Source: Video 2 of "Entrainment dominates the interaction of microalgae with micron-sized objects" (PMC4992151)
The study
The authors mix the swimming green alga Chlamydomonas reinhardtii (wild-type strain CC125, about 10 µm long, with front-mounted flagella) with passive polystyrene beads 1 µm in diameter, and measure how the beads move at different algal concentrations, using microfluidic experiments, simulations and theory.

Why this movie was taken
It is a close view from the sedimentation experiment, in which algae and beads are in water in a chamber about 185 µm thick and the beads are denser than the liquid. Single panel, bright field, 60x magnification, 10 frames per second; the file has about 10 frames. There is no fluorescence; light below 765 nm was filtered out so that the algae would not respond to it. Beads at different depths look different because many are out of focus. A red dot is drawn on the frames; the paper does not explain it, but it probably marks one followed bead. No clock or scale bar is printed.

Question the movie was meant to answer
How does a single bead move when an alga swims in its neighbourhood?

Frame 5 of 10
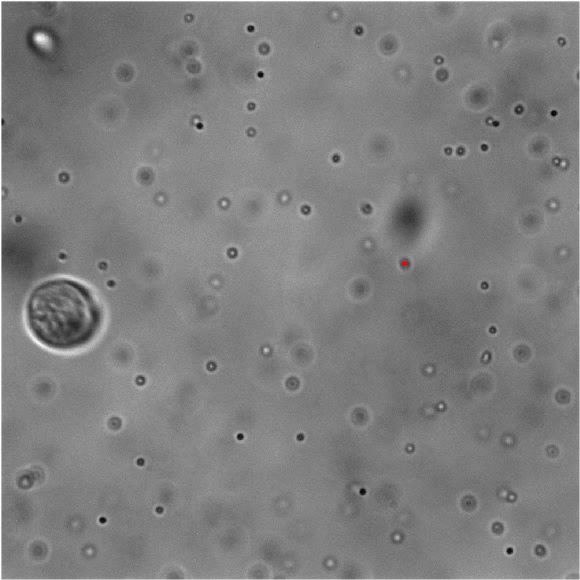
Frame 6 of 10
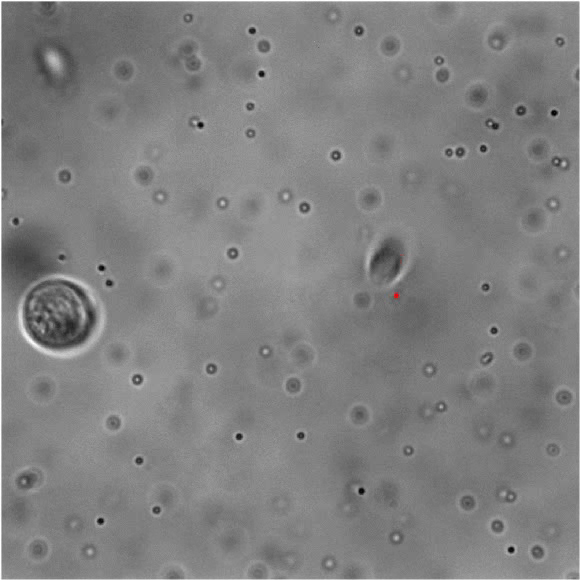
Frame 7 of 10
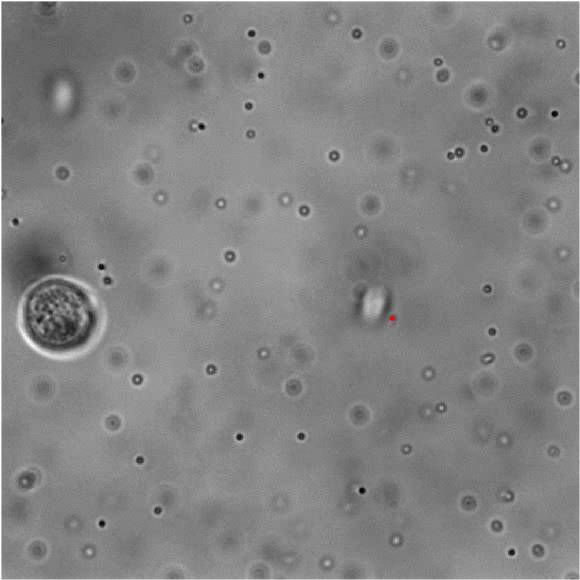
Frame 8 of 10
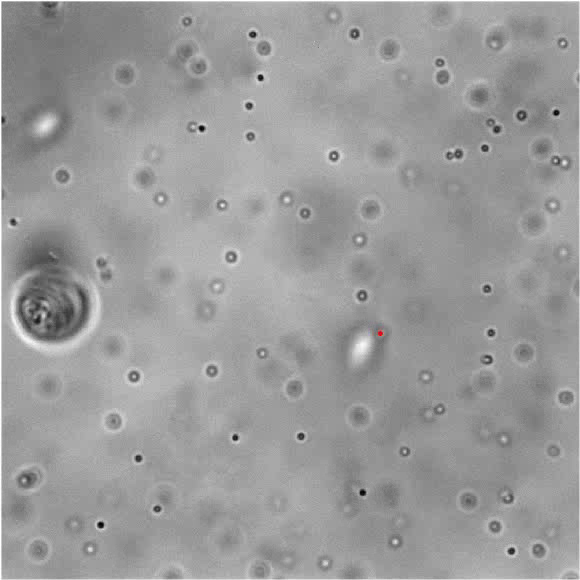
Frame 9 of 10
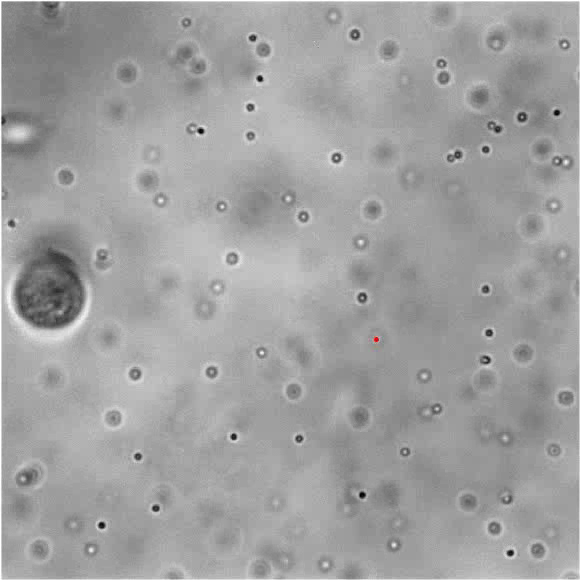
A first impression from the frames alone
One close pass gives the marked bead a directed, unreversed jump, with the bead slipping from front to flank to rear. Seen: after thermal-sized steps, the marker moves about 5, 3.5, 3 and 1 µm per frame along the cell's heading and then stops, with no return. Known: viscous flow is strongest near a moving body and can entrain particles, whereas far-field flow mostly moves them in loops. Inference: rare close encounters could dominate bead transport and give a long tail to step lengths. Flagellar contact is not excluded. This addresses the movie's purpose directly, so it is important but probably intended.

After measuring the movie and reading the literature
Swimming alga pushes one bead a long way
In one filmed event, a swimming alga met one tiny bead almost head-on, pushed it about 15 micrometres forward in about half a second and left it behind, while three neighbouring beads were not carried along; the paper that made the movie reports exactly this.

When a swimming alga comes at a small bead nearly head-on, it can push the bead ahead of itself, let it slide along its side and drop it behind. This movie shows one such event in one bead, which is what the authors took it to show.

The cause is not tested here: ten frames at ten per second cannot show the flagella or the depth of the bead. What is seen is the movement. The marker on the bead moves only a few pixels per frame until the alga arrives. From frame 5 it steps 33, 23, 17.5, 7 and 0.6 pixels along the alga's direction of travel, ending 81 pixels away. Among 77 other beads followed throughout, 99% of steps are below 5.4 pixels and none ends more than 16 pixels from its frame 4 position; my linking would have refused steps above 9 pixels, so beads with larger steps could be missing from that group. Drift is below one pixel per frame. With Brownian motion as a ruler, one pixel is about 0.19 micrometre, the jump about 15 micrometres in about half a second, and the alga's speed near the paper's average.

The bead begins ahead of the cell and ends behind it, so it was not stuck. None of three neighbours, about 3 to 8 micrometres from the path in projection, was carried: one moved back and returned, two ended 8 or 9 pixels away. The nearest of these counts against a simple rule that any bead close to the path is carried, although its depth is unknown.

Other points against: after frame 5 the bead is faint, and the shadow under the dot in frames 9 and 10 is darker than only 94-96% of random sites. 'No return' rests on one or two frames. Movie 3 removes much of this doubt: a visible bead goes from front to flank to rear and is left behind. Movie 1 shows long jumps, but the frames I viewed do not show the alga that caused them.

The best explanation is entrainment close to the body. Whether flagella or the body touch the bead is undecided; a later paper found flagellar interaction prominent for larger beads.

The source paper reports all of this. It cites this movie as an entrainment event and describes the slide from apex to rear. Figures 1 to 4 and Supplementary Figure 6 give the event, jump lengths, waiting times, displacement tails and the split from loops. The peer review file says why the movie was added. The finding is real and correctly read, but it is the paper's main result.

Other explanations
1) Flagellum or body contact helps push (about 50% that it contributes; compatible with the main explanation). For: projected gap to the body is near zero in frames 6-8; PMC9378696 reports direct flagellar interaction as prominent for larger colloids. Against: no direct evidence; flagella not resolved. Untested.
2) Marker switched to another bead (about 5%). For: bead hard to see in frames 6-7, a new blurred spot in the wake near (362,270), weak shadow in frames 9-10. Against: smooth marker steps, dark lobe in frame 8, neighbours A, W and D accounted for, and Movie 3 shows the same path with a visible bead.
3) Bead stuck to the cell (under 2%). Against: it falls from front to rear and stays behind.
4) Far-field loop (under 2%). Against: 81 px nearly straight, no reversal seen, though only 1-2 frames follow release; of 3 neighbours, A alone shows a clear out-and-back move.
5) Drift or missing frames (under 1%). Against: drift below 1 px and normal steps of other beads. The brightness jumps at 4->5 and 7->8 do not come with displaced beads.

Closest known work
Nearest: PMC4992151 (source, opened): same event, same movie, full statistics; nothing is left as new. PMC9378696 (opened, passages): larger colloids with microalgae under confinement, fast jumps between diffusion, flagellar interaction prominent; differs in bead size and aim. It cites Mathijssen, Jeanneret and Polin 2018 'Universal entrainment mechanism controls contact times with motile cells', which I did not find in the open collection. PMC10723115 (opened, passages): tracer theory citing the source. PMC13014229 (opened, passages): cites the source; its subject is bioconvection transport. PMC5215566 (opened, passages): near-cell flow and prey capture in biflagellates; no bead jumps in the passages read. PMC3127909 was not available.

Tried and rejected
Drift, repeated or missing frames: rejected. Thermal step: rejected; marker steps of 33, 24 and 19 px against a 99th percentile of 5.4 px (maximum capped at 9 px by my linking). Marker switch: not supported, not fully excluded. Far-field loop: rejected for the marked bead; one of three neighbours goes out and back. First reader's scale: replaced by about 0.19 um/px. Automatic tracking lost the beads nearest the pass; they were followed from hand-placed seeds, and frame 6 of W is wrong and unused. My first draft gave the neighbours as 6-9 um from the path; checked against a check and 32 positions they are about 3-8 um, and this is corrected.

